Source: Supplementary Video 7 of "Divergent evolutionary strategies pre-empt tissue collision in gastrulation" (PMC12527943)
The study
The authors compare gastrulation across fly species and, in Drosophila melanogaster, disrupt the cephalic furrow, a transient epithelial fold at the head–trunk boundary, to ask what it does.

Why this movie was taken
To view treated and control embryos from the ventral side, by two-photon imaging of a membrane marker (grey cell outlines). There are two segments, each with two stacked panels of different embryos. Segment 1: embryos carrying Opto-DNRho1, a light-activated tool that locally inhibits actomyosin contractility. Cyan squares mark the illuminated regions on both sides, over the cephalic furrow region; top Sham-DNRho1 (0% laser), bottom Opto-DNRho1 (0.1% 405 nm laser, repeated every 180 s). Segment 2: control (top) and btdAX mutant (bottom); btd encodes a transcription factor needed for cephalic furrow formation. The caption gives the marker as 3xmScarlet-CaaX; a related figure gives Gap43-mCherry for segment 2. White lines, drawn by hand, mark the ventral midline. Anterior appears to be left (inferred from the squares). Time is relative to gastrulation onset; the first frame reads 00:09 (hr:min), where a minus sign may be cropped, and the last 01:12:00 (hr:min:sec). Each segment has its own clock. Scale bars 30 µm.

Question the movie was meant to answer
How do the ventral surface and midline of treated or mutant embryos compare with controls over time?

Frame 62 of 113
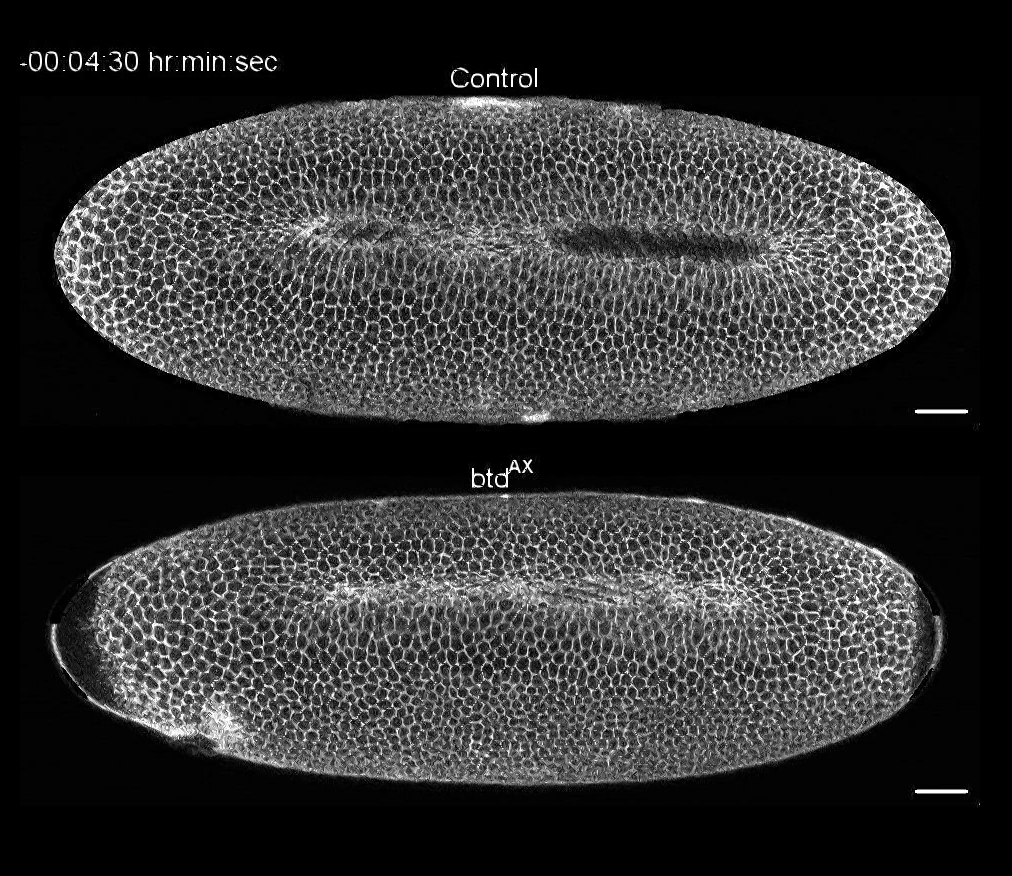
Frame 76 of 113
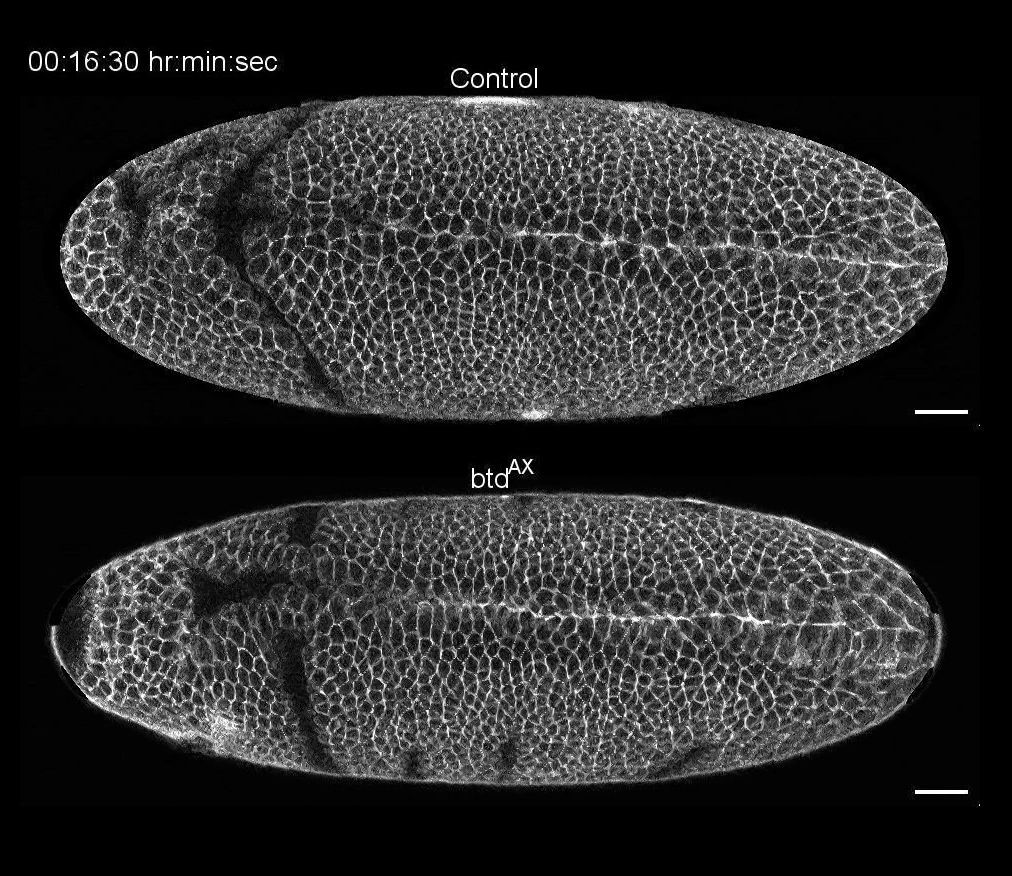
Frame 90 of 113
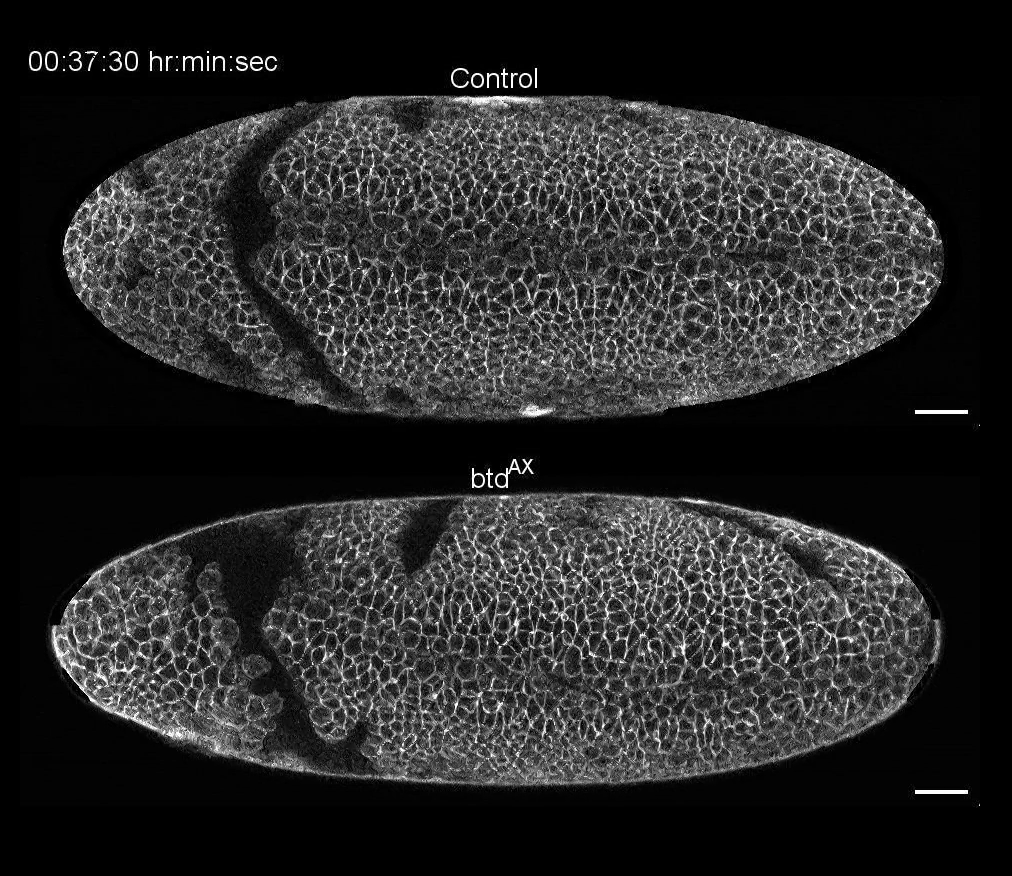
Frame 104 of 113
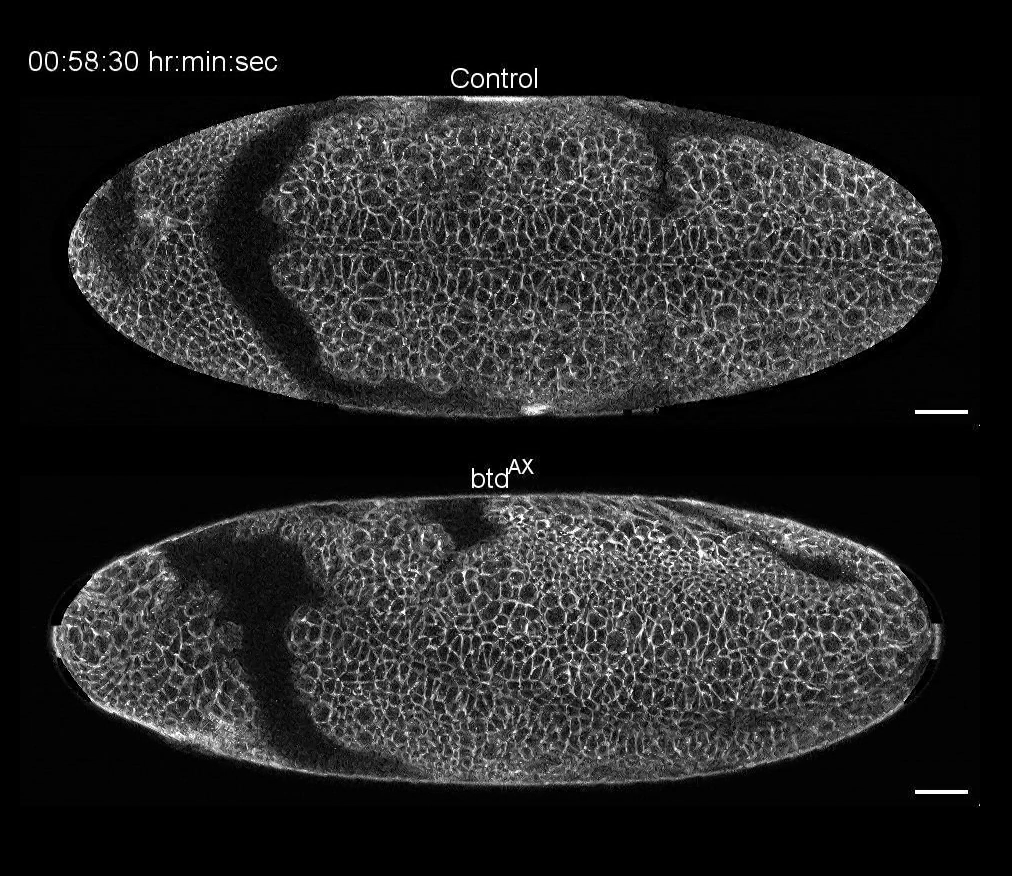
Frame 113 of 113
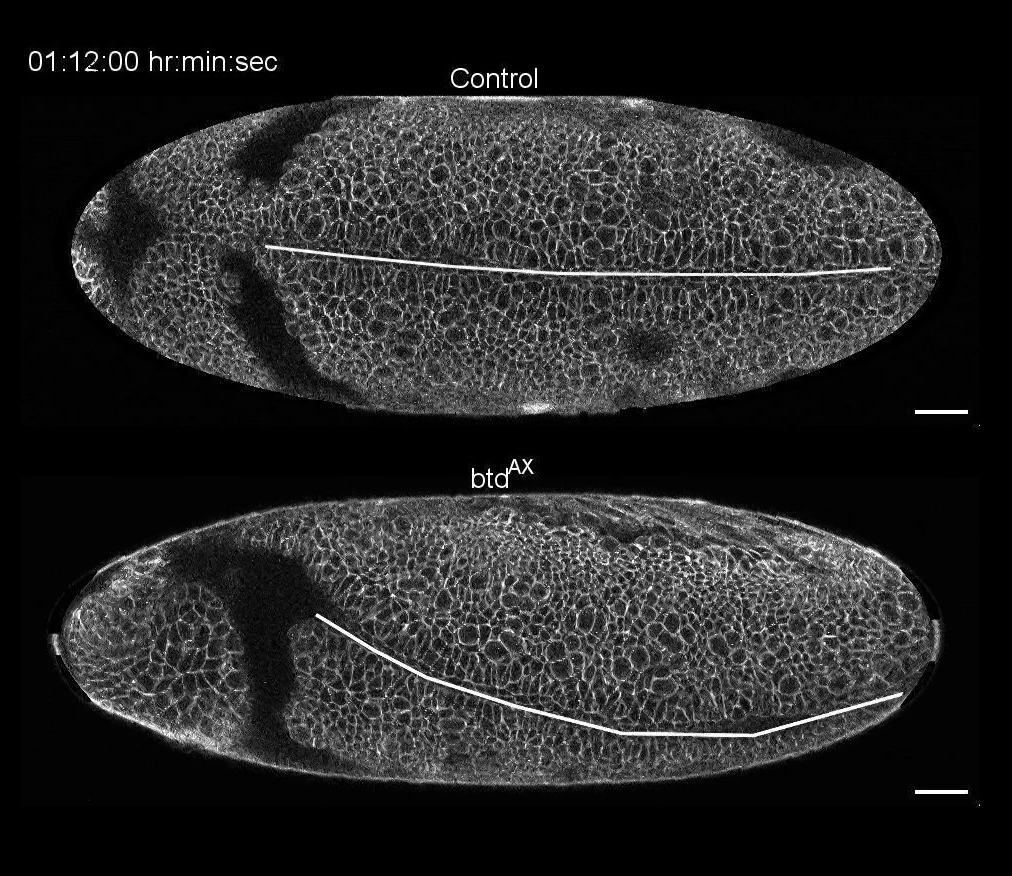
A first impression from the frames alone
Brief, bilaterally matched trunk clefts in a normal embryo, followed by an isolated round pit. Seen: transverse clefts form on both flanks at nearly the same head-to-tail position in the posterior half of the trunk. They are prominent at 57-58.5 min and mostly gone by 61.5 min, while large round cells fill the same tissue. Separate small dark depressions appear at other flank sites, including a round one at 72 min. Inference: these may be short elastic buckles produced by synchronous mitotic rounding even with a cephalic furrow present, or boundaries between mitotic domains. If so, the cephalic furrow does not absorb all compression. Their matched positions argue against random damage.

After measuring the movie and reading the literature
Brief paired grooves in one embryo's trunk
In one normal fly embryo, about an hour after gastrulation starts, a narrow dark groove opened briefly on both sides of the trunk, followed ten minutes later by a pair of round dark spots, but neither was clearly seen in any other embryo and their cause and depth are untested.

First, what is missing. No cross-section shows that the tissue dips, the attempt to count dividing cells failed, and the pattern is clear in 1 of 3 furrow-bearing embryos viewed at the right age. The cause is therefore untested.

What is seen is real. In the normal embryo of segment 2, a dark transverse cleft opens on the lower trunk flank just after 50 minutes and its partner opens on the upper flank a few minutes later. At 57 minutes they lie at 0.65 of embryo length, about 3 um apart along the axis and 10-12 um wide. By 61.5 minutes they have almost gone. They drift backwards, in the direction of the tissue, unlike a fixed dark patch in the Sham embryo. Cell outlines are missing inside them.

The first reader was wrong about the later pit: it has a partner on the other flank at 69-70.5 minutes. It was also not the only other feature, since a weaker depression lies 110 um further forward, mostly on one side. The pits share the clefts' level in the embryo, but drift suggests they are not the same cells.

The views sample one plane just below a smoothed surface, so a small dip should look dark, as the cephalic furrow does. A shallow dip caused by crowding among dividing neighbours is the likeliest reading, at about even odds. Against it, rounded cells are widespread while the strong cleft has one level, and my cell count shows no burst. Ends of dorsal folds remain possible: a persistent fold in the lateral movie sits near the forward depression, though nothing similar is seen near 0.65 before that movie ends at 39 minutes. Parasegmental grooves are described later and at every boundary. A projection error is less likely because the marks are paired and move.

Other embryos do not help. The btd mutant, which is twisted, lacks the clefts; Sham shows none clearly; the lateral control in Video 5 shows none by 57 minutes; the rest stop too early or were viewed only to 45 minutes. A published water control at 69 minutes shows no paired pits.

The paper prints a control with unlabelled flank spots at 66 minutes and no passage found discusses them. The wider inference, that an embryo with a furrow can still fold elsewhere, is already published: 28 of 36 wild-type embryos form small folds near the head-trunk boundary. Only the place and time are left as new, in one embryo.

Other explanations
1. Ventral end of a known dorsal fold or of the lateral groove (about 20%). For: the upper cleft joins a dark band along the lateral edge; a fold behind the head furrow persists to 39 min in the Video 3 control at roughly the level of the weak 0.44 depression. Against: no transverse fold near 0.65 there up to 39 min; the round pits stand free of the edge. Not excluded between 39 and 57 min.
2. Early parasegmental groove (about 15%). For: transverse, bilateral. Against: described from mid-stage 10, which is later (PMC5964650), and at every parasegment boundary; here one strong and one weak level 110 um apart. No Engrailed marker, so not excluded.
3. Height-map or projection error without indentation (about 15%). For: a one-plane projection exaggerates small height differences. Against: left-right pairing and backward movement. The Sham embryo has a fixed dark patch near (740,162) from 21 to 111 min, showing how a static artefact looks; the clefts differ.
4. Random damage: unlikely (below 5%, within the rounding), because paired and reversible.

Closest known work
PMC12527948 (opened, passages; companion paper): 28 of 36 wild-type embryos (77.8%) form small ectopic folds in front of or behind the cephalic furrow, linked to mitotic domains and germ-band extension. Same: transient folds despite a furrow, so 'the furrow does not absorb all compression' is already published. Differs: near the head-trunk boundary and during gastrulation (mutant folds at about 20 min). Left as new: only the place (0.65 length) and time (57 min), in one embryo.
PMC5964650 (opened, passages): shallow transient parasegmental grooves from mid-stage 10, requiring Wingless. Same: shallow transverse wild-type trunk grooves. Differs: later and segmentally repeated.
PMC6302072 and PMC8918137 (not opened; abstract openings only): boundary cables and division orientation; parasegmental grooves across arthropods.

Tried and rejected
Left-right correlation against circular shifts: r=0.72 at frame 103, but up to 0.67 at frames without clefts and not significant at cleft frame 101 (p=0.219); not used as evidence. Round-cell count: similar in every band and frame; no support for a mitotic burst. Dark-patch detector on Sham: mainly a fixed patch and image corners, with scattered small patches; no clear moving pair. Sham furrow as positive control: the region includes cyan-square edges, so invalid, and Sham absence is weak. String mutants in Video 5: uninformative because the control is also negative. Isolated pit: rejected, paired. Clefts and final pits as one recurring site in the same cells: not supported by drift.

